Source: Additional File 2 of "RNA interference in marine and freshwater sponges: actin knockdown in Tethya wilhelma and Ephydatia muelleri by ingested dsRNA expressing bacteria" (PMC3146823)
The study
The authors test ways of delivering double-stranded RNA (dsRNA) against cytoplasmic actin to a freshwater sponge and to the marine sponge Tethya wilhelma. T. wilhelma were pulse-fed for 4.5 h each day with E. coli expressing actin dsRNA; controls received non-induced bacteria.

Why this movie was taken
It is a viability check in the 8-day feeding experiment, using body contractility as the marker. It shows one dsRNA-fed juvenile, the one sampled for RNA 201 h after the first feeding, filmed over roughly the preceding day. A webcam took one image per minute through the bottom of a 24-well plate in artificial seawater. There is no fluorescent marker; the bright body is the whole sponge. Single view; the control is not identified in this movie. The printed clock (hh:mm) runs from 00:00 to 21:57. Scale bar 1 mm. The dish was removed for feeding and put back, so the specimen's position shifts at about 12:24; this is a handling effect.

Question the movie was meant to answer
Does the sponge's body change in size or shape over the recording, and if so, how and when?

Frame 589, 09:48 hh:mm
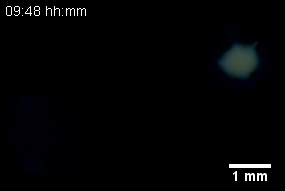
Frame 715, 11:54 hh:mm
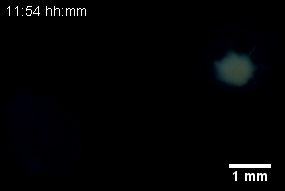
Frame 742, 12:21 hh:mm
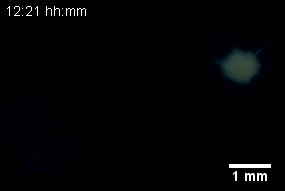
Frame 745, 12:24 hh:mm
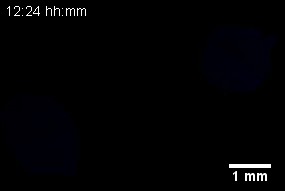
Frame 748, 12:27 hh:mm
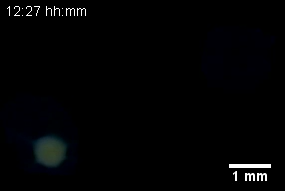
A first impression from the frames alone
Contraction stops about four hours before handling, during a phase of extension growth and travel. Seen: six full contractions come 63 to 99 min apart, with the last minimum at about 08:06-08:09. No full contraction follows before the dish is removed at 12:24, and the next one in view has its minimum at 17:06. In the same quiet hours before handling, a thin filament grows, new points appear around the margin and the body shifts. Other work reports fairly regular cycles in this species. Inference: the juvenile may switch between a pumping/contracting state and a remodelling/creeping state, with whole-body contraction held back while extensions are built. The pause began before handling, so handling did not start it. Feeding history or actin dsRNA could still contribute. This is one animal without a control.

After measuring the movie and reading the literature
A young sponge pauses its regular contractions
A young sponge that had been squeezing about every 85 minutes stopped for at least four hours before it was fed and grew one long thin outgrowth meanwhile, but it moved no faster than usual then, and it could also extend and travel while squeezing regularly.

No control film, second animal or second pause exists here, so nothing about cause can be tested. What can be checked is one pause in one sponge.

The pause is real. The juvenile contracts as a whole six times before 08:10, at 63-99 minute intervals, each time losing about a fifth of its projected area. From 08:54 until the dish is lifted at 12:24 no dip exceeds about 5%. Body colour, which does not depend on outlining, marks 10 of 10 full contractions in the film and none in this interval.

The longer gap to 17:06 must be split. About 4.2 hours are undisturbed; the rest is mostly the bacterial meal, when turbidity limits measurement. The first image after handling looks contracted, but changed contrast leaves this unproven. Rhythm returns near wash-out, with intervals of 84-87 minutes.

One filament does lengthen in the quiet hours. Reach is higher there than in any of the other 11 segments, at 5 of 5 thresholds. This is the measurement most favourable to the first reader and against a complete dissociation. Its corner, however, was visible before the last early contraction.

The travel half of the claim fails. Net speed in the pause is 49 um/h, 8th of 11 non-feeding segments; equal-length windows give 34-91, against 2-73 earlier and 24-195 later. My first binning had suggested an increase, which did not survive.

Nor do remodelling and contraction exclude each other. Between the contractions at 17:06 and 18:33 a point extends while the body moves at 182 um/h, and the point then shortens. That is 1 of 4 late segments for extension and 2 of 4 for speed above 150 um/h. Two cautions apply: this point nearly equals the filament only at the lowest threshold, and the animal had just been displaced, so it may have been re-attaching. Reach falls at 10 of 10 contractions, but beyond plain body shrinkage clearly at only 2.

I infer an occasional lapse of the rhythm with extension and creeping running on their own schedules; a permissive effect of the lapse on filament length remains possible. Under adrenaline this species likewise stays expanded while its extensions behave normally, and circadian rhythms are cited in Tethya, though time of day is unknown here.

The authors already plot this animal's pause in Figure S9C and write that contractions are regular "for most of the time". The text searched does not mention the filament. What is left is a single coincidence.

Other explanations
1. True switch between contracting and remodelling/creeping states (about 8%). For: longest filament built in the pause (1 of 1). Against: no excess travel in the pause; extension plus fast travel during regular contraction in 1 of 4 late segments; corner visible beforehand. Not tested: chance co-occurrence, since n = 1.
2. Permissive link: no contraction, so a filament grows longer (about 15%). For: reach falls at 10 of 10 contractions at each of 4 thresholds tested. Against: in most of these the fall (20-60 um) is about what body shrinkage alone gives; it clearly exceeds it at only 2 of 10 (17:06 and 18:33, about 140 um at threshold 6). Among early cycles the longer intervals do not give longer reach.
3. Circadian or light-linked slowing (about 12%). For: circadian rhythms cited for two Tethya species; 12 h light regime in culture. Against/untestable: filming clock and lighting not given; same period before and after.
4. Feeding history or actin knockdown (about 5%). For: week of daily pulses. Against: same period before and after; authors report no rhythm change. Untestable without a control trace.
5. Segmentation artefact: under 2% before 12:24; about 15-20% that an event was missed during feeding, where the authors warn of restricted accuracy.
The second half of the gap is a separate question: feeding or handling may prolong it (about 50%), as contractions return within about 10-40 min of wash-out.

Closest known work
Nearest overall: PMC3146823 (source, opened), which plots the same pause. Left as new: only that one filament lengthened during it, in one animal.
Nearest independent: PMC1502136 (opened). T. wilhelma endogenous cycle 78.3 +/- 5.3 min in one untreated series; long irregular cycles under adrenaline, staying expanded while extensions elongate and retract normally; notes circadian rhythms and a possible acetylcholine role in extensions. Same: long expanded phase with extension activity. Differs: drug-induced, not a spontaneous pause in a juvenile.
PMC2749020 (opened): stage-4 buds are functional juveniles with filamentous extensions on megasclere bundles; no contraction timing in the passages read.
PMC5800844 (opened): contractions persist at 4-100% air saturation and cease at or below 1.86%; no extensions in the passages read.
PMC4237394 (opened): canal flow and regular contractions; no pauses in the passages read.
Nickel 2004, Nickel & Bruemmer 2004 and Bond & Harris 1988 are cited there but not read; searches did not return them, so a prior report of such pauses may exist.

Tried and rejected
Fixed-threshold areas, replaced because brightness falls after handling. Hidden contraction before handling: none by colour. Pooling 08:09-17:06 as one pause: rejected, it spans feeding. Travel increase in the pause (a check binning): rejected, it vanishes in per-cycle and equal-window tests. Equal reach at 17-18.5 h: narrowed, holds only at the lowest threshold. "Each contraction pulls extensions back": narrowed, clearly more than body shrinkage at only 2 of 10. Contraction at handling: inconclusive. Dips at 10:57 and 12:00 as weak cycles: no colour peak.

